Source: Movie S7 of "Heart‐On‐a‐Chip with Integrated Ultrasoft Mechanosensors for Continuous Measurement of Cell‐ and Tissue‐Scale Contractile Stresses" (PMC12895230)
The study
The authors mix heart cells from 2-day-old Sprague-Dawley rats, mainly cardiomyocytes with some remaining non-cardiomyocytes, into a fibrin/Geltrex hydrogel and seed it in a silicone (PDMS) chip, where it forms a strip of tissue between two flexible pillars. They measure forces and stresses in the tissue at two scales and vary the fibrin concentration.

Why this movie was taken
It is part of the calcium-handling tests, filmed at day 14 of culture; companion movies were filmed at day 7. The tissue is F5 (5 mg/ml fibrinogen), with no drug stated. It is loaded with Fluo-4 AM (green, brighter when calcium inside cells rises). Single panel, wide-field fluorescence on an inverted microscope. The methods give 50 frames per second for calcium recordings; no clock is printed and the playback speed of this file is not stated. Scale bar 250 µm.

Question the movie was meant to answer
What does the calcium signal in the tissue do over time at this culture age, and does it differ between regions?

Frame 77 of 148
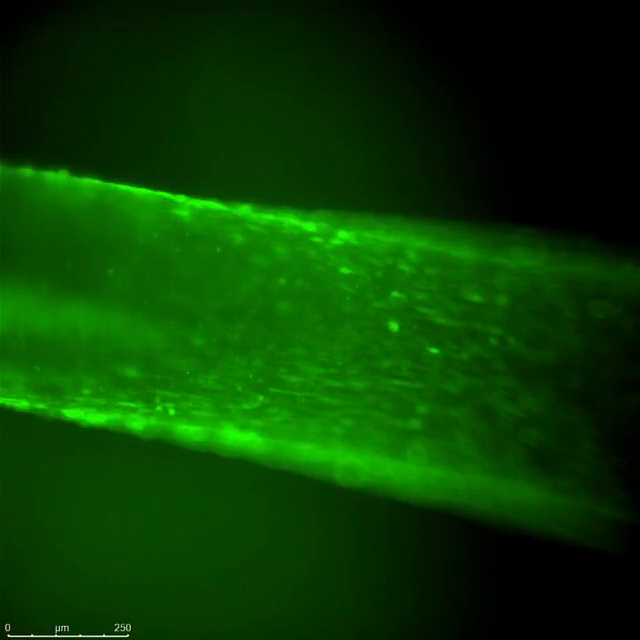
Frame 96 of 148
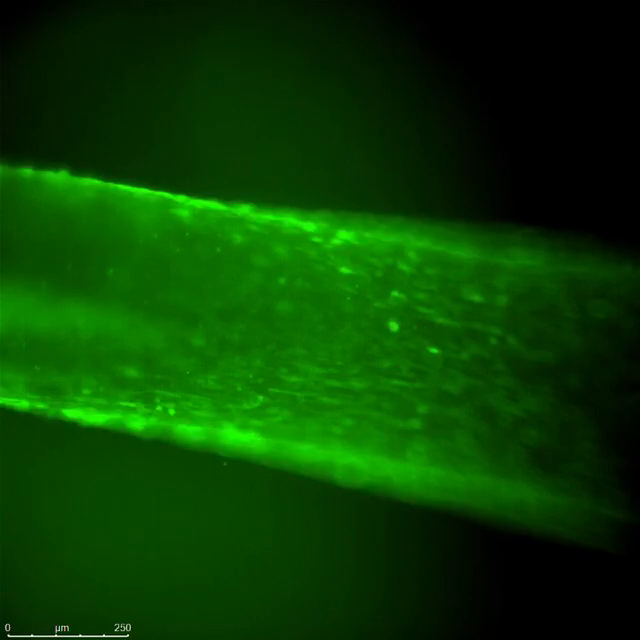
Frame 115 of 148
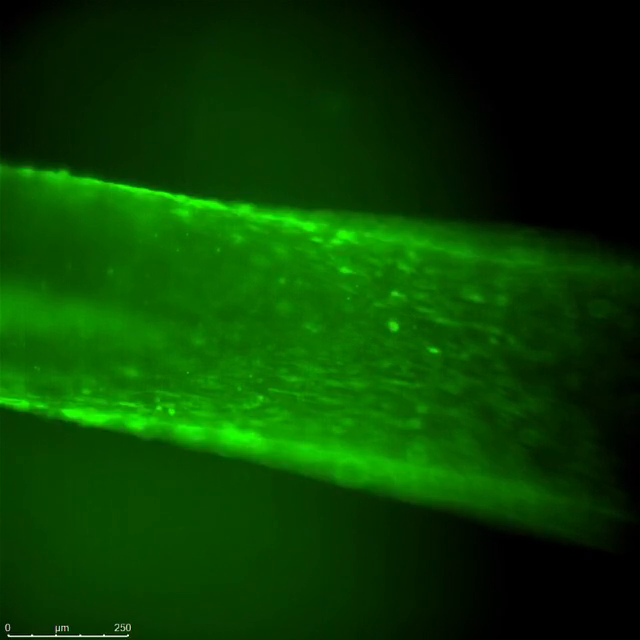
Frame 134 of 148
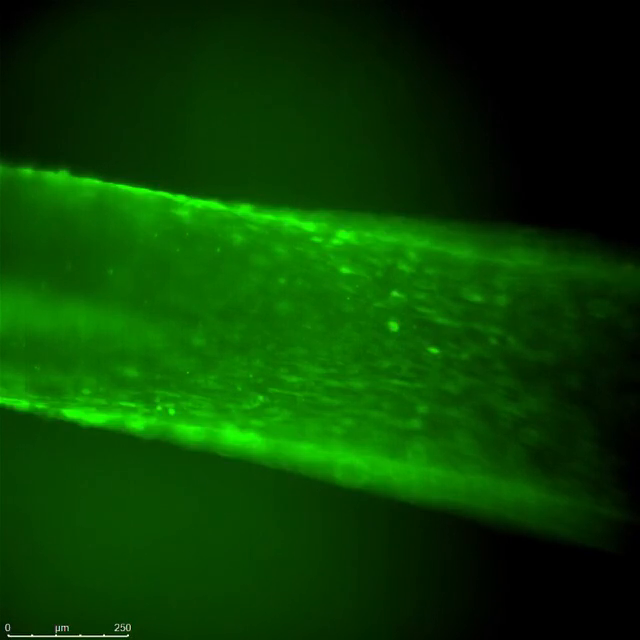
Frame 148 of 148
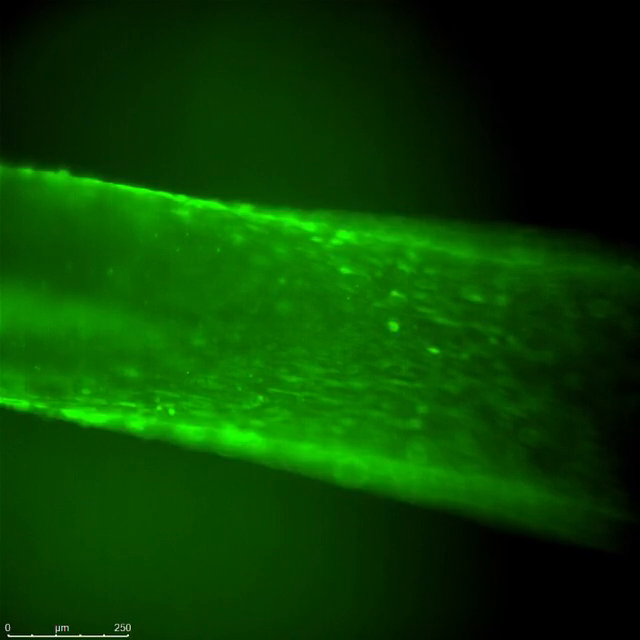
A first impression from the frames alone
Ordered slow spread from a point source through slender cells to a compact neighbour. Seen: a point brightens at frame 103, the slender cells at 104 and the compact cell at 105 to 106. The slender-then-compact order also occurred at frames 31 to 33, while at frame 43 the slender cells flashed alone. Inference: this is a repeatable one-way path with unreliable transmission. About 70 µm in two frames is at most a few mm/s at 50 frames per second, far below normal electrical conduction. A propagating calcium wave, a weak junction with long delay, or signalling through a thin non-cardiomyocyte process could explain it. The early point may be the initiation site.

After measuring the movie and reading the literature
Calcium flashes sometimes pass between neighbouring heart cells
In one strip of two-week-old lab-grown rat heart tissue that its makers describe as lacking calcium activity, a thin cell or cell group flashed three times and an adjoining round cell flashed one frame later in two of those three, though the round cell also flashed twice on its own.

First, what is missing: the tests that would show one cell driving the other (gap-junction or release-channel block, cell labels, a long recording with a clock) cannot be run here, and the two day-7 movies could not serve as controls because whole-tissue beats hide isolated flashes. Everything rests on one pair of sites with three and four flashes.

The authors say this two-week tissue lacks calcium mobilization. The movie shows otherwise locally: a patch at the right edge beats about every 12 frames and a few interior sites flash.

The reported sequence is real. A spot lights at frame 103, a slender two-branched structure about 58 µm long at 104, and a compact cell at 105-106, all more than 20 times frame noise. The spot is the right end of the slender structure. It clearly leads in one of three flashes; before frame 31 its early rise is modest, and before 43 it is within its own fluctuations. The structure recurs with the same shape (r 0.75-0.87), so it is no drifting particle. Frame 31 is a compression refresh frame, which blurs that onset, but frame 104 is not.

The compact cell follows the slender structure by one frame in two of three flashes. It also fires alone twice, at 74-76 and 132, which the first reader missed; the slender structure stays silent both times. A chance match of this kind has p = 0.014 after allowing for every ordered pair of the four sites, but 0.073 with a looser lag, and one distant cell also happened to precede the compact cell by a frame. Linkage is more likely than not, not shown. A one-way path is compatible with the counts but not established.

'Slow' is only loosely bounded. The lit edges are about 10 µm apart, so most of the 73 µm route lies inside the slender structure. One to three frames mean about 1-4 mm/s at the stated rate, or 0.7-2 mm/s if Fig. 5A's clock is right. Calcium beats there are about four times faster than the contraction rate in Fig. 4E, so the clock is uncertain. This is below monolayer conduction (about 150 mm/s) and above waves inside injured myocytes (about 0.12 mm/s), and cannot name a mechanism.

The best explanation, inferred, is local release that sometimes recruits a touching, independently active neighbour, in tissue where myocytes have become disconnected. Unreliable, delayed relay is known in designed myocyte-fibroblast chains and staggered release in adjacent myocytes. What remains new is a single example in tissue reported as silent.

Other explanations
1. Independent flashes that coincided: about 33%. For: two ordered pairs only; 2 of 4 compact flashes solo; another cell (x222,y285), about 160 µm away, began at 73, one frame before the compact flash at 74 (1 of 1 match). Against: exact +1 lag twice (0.014 family-wise) and adjacency. 
2. A common unseen driver (out-of-focus cell or diffusing signal) reaching both at different delays: about 14%. For: thick tissue, wide field. Against: adjacency makes direct spread simpler. Not excluded. 
3. Codec or particle artefact: about 3%. For: frame 31 is a full-refresh frame (31, 61, 91, 121), so its exact onset is less certain, and bidirectional coding might leak a weak early signal into frames 30 or 42; a drifting particle exists elsewhere (x218-233,y458-470, frames 88-104). Against: 104 is not a refresh frame, frame 31 shows the compact cell dark, the branched shape recurs in place, and the patch middle shows no early rise. 
4. Focus or tissue motion: very unlikely; changes are positive and local.

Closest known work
Nearest: PMC3123623 (opened), cardiomyocyte-fibroblast chains on a chip: one fibroblast delays signals 0.67-6 ms, two by 11 ms, and synchrony is sometimes lost. Same: delayed, unreliable relay between few heart cells. Differs: electrical recording, designed chains, delays shorter than a frame here, known cell types. 
PMC6062622 (opened): spontaneous releases in adjacent rat trabecular myocytes with onset spread of about 30 ms. Same: staggered release in neighbours. Differs: drug-induced, no fixed order in the passages read. 
PMC9842683 (opened): calcium waves in single rat myocytes at about 118 µm/s that do not reach neighbours; injured adult heart. 
PMC7771078 (opened): injury-evoked calcium spread at 4-9 µm/s; far slower. 
PMC10920281 (opened): myofibroblast contact slows monolayer conduction only from about 151 to 127 mm/s at 1 Hz. 
Left as new: only this one example, in day-14 tissue described as calcium-silent. Passages, not whole papers, were read.

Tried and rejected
Drifting particle with motion blur: rejected, same branched shape at three times. 
Codec refresh: real, and gives many false detections at 32-34 along the tissue edges, but not the 104-105 order. 
Tip-first in all three flashes: narrowed to 1 clear, 1 modest, 1 not distinguishable; a check's spatial control looked stronger because it compared with other places, not with the tip's own history. 
Phase lock to the beating patch: none. 
S5 and S6 as controls: detector not specific there. 
Frame rate from S6 against Fig. 5B: peak intervals did not match cleanly, which weakens the S5/Fig. 5A calibration.

